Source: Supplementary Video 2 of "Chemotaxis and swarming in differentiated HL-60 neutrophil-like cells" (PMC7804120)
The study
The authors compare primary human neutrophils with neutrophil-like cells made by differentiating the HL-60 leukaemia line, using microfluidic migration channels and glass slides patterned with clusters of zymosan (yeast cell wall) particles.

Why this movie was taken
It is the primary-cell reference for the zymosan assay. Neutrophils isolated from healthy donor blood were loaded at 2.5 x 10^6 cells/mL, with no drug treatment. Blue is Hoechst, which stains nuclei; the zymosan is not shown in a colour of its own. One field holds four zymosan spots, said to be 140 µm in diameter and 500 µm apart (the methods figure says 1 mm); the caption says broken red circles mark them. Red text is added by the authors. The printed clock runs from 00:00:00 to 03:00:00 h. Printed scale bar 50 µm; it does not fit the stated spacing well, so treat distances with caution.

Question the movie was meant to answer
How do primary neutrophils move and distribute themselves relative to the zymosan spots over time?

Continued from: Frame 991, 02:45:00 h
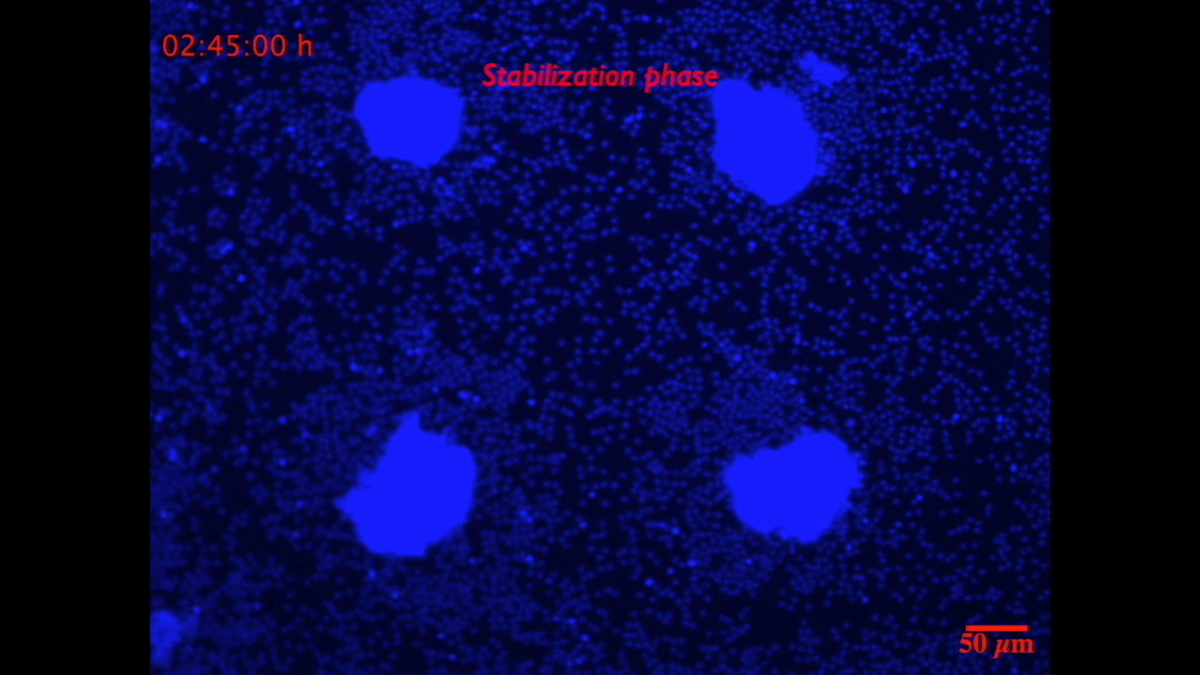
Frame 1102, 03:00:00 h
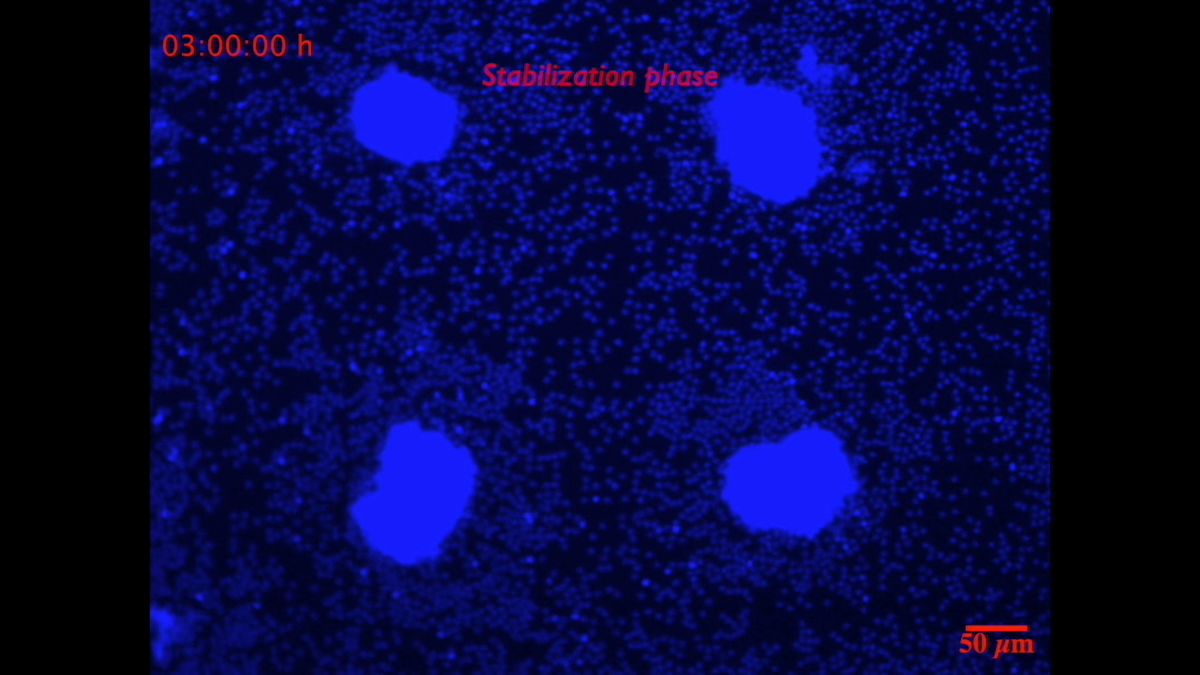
The swarms end in dynamic balance: neutrophils stay massed on all four targets and still rearrange, without sustained growth or collapse. The swarm nearest the off-target cluster loses its long-held tip between 2:50 and 2:55 and blunts its flank point. A notch opens between the two positions, with dim nuclei beside it, consistent with contractile compaction plus some loosening at the edge.

The satellite frays to a small bright core with a looser skirt, while another faint group appears beside the same parent within the last five minutes. Both could be neutrophils shed in clumps or new gatherings; without tracks, neither is excluded. The off-target remnant persists, so its dispersal is incomplete.

By the printed scale bar the final swarms are about 85–105 µm across, inside the drawn circles and below the stated 140 µm; by the stated 500 µm spacing they would be about 130–165 µm. Whether the zymosan edge limits their spread therefore cannot be judged. Many neutrophils remain outside, and about 60% of those far from a swarm now hold still over five minutes, so much of the leftover carpet has stopped moving. Overall, primary cells lagged briefly, swarmed within 15–20 minutes, then mainly maintained and reshaped those swarms while the unrecruited cells slowed.

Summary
Neutrophils probably turn a few contacts with zymosan into collective recruitment: engaged cells release attractants such as LTB4, known from other work, and arriving cells adhere and pack together. Here they lay as a near-even carpet at 0:00 and showed no clear excess on the targets at 5 minutes. They grouped on all four by 10 minutes and formed dense swarms by 15–20 minutes. The late starters filled in, all the swarms were solid by about 30 minutes, and their summed footprint rose by about a third from 20 minutes to a plateau at 35–40 minutes, drawing mainly on cells just outside. After that it stayed within about a tenth of that level, while neutrophils kept reshaping lobes and tips, as contractile, cohesive aggregates would. Looser cells formed haloes between about 0:50 and 1:25, a satellite aggregate separated near one swarm by 1:40, and an off-target cluster grew, compacted and later frayed. Meanwhile the unrecruited carpet slowed: almost no nucleus kept its place over five minutes at 0:20, but about 60% of those far from a swarm did by 3:00, and only about a quarter of those in the haloes. All four swarms persisted to 3:00, with many neutrophils still outside. Signalling and cell exchange were not measured, and saturated Hoechst could hide stacking.

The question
Primary neutrophils gather selectively on all four zymosan spots after a short lag, then stay there for the rest of the three hours while many cells remain between spots. The movie answers the question of distribution clearly: 0:00 shows the unrecruited carpet, 0:10–0:20 the recruitment, and 1:30–3:00 the persistent swarms with haloes. How individual cells move is answered only in part: nuclei can be shown to move or hold still between images, but five-minute intervals and crowding hide speed, direction and exchange. The footprint plateau precedes the printed "Stabilization phase" at 2:00 and is closer to the roughly 60 minutes given in the caption; the authors' separate graph of a primary-neutrophil swarm levels off by about 30 minutes. Saturation prevents cell counting. With no zymosan-free control here, the cause of clustering is inferred from the targets' placement.

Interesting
1. Swarms shift unequally. Between 0:20 and 3:00 the former ring's centre moves by nearly half a swarm width, mostly between 0:40 and 1:30, while its late-starting neighbour ends almost where it began, so the array loses regularity. Neutrophils may drag zymosan or creep partly off it. Confidence that the swarms really move is high, because stationary bright nuclei shift by only a few micrometres or less after about 0:30; the mechanism is open, and labelled zymosan would test it.

2. Neutrophils stop moving far from the swarms first, while the haloes stay mobile longest. Haloes surround all four swarms, and at the two that share a row with the off-target cluster they lie mainly on the side facing the rest of the array (2:20, 3:00). Attractant may still reach halo cells but not distant ones; cells far away may also simply adhere firmly or tire. The contrast is clear, although improving focus could exaggerate the slowing; its cause is not. Tracking sparsely labelled cells at shorter intervals, with GRK2 or LTB4-receptor inhibition and a zymosan-free field, would help.

3. A satellite forms late beside one swarm and frays by 3:00, when another faint group appears nearby. It could be a shed fragment or a new focus around a dying cell or displaced zymosan. Confidence in any one origin is low; faster imaging with labelled zymosan, a death dye and an LTB4-synthesis inhibitor could separate them.

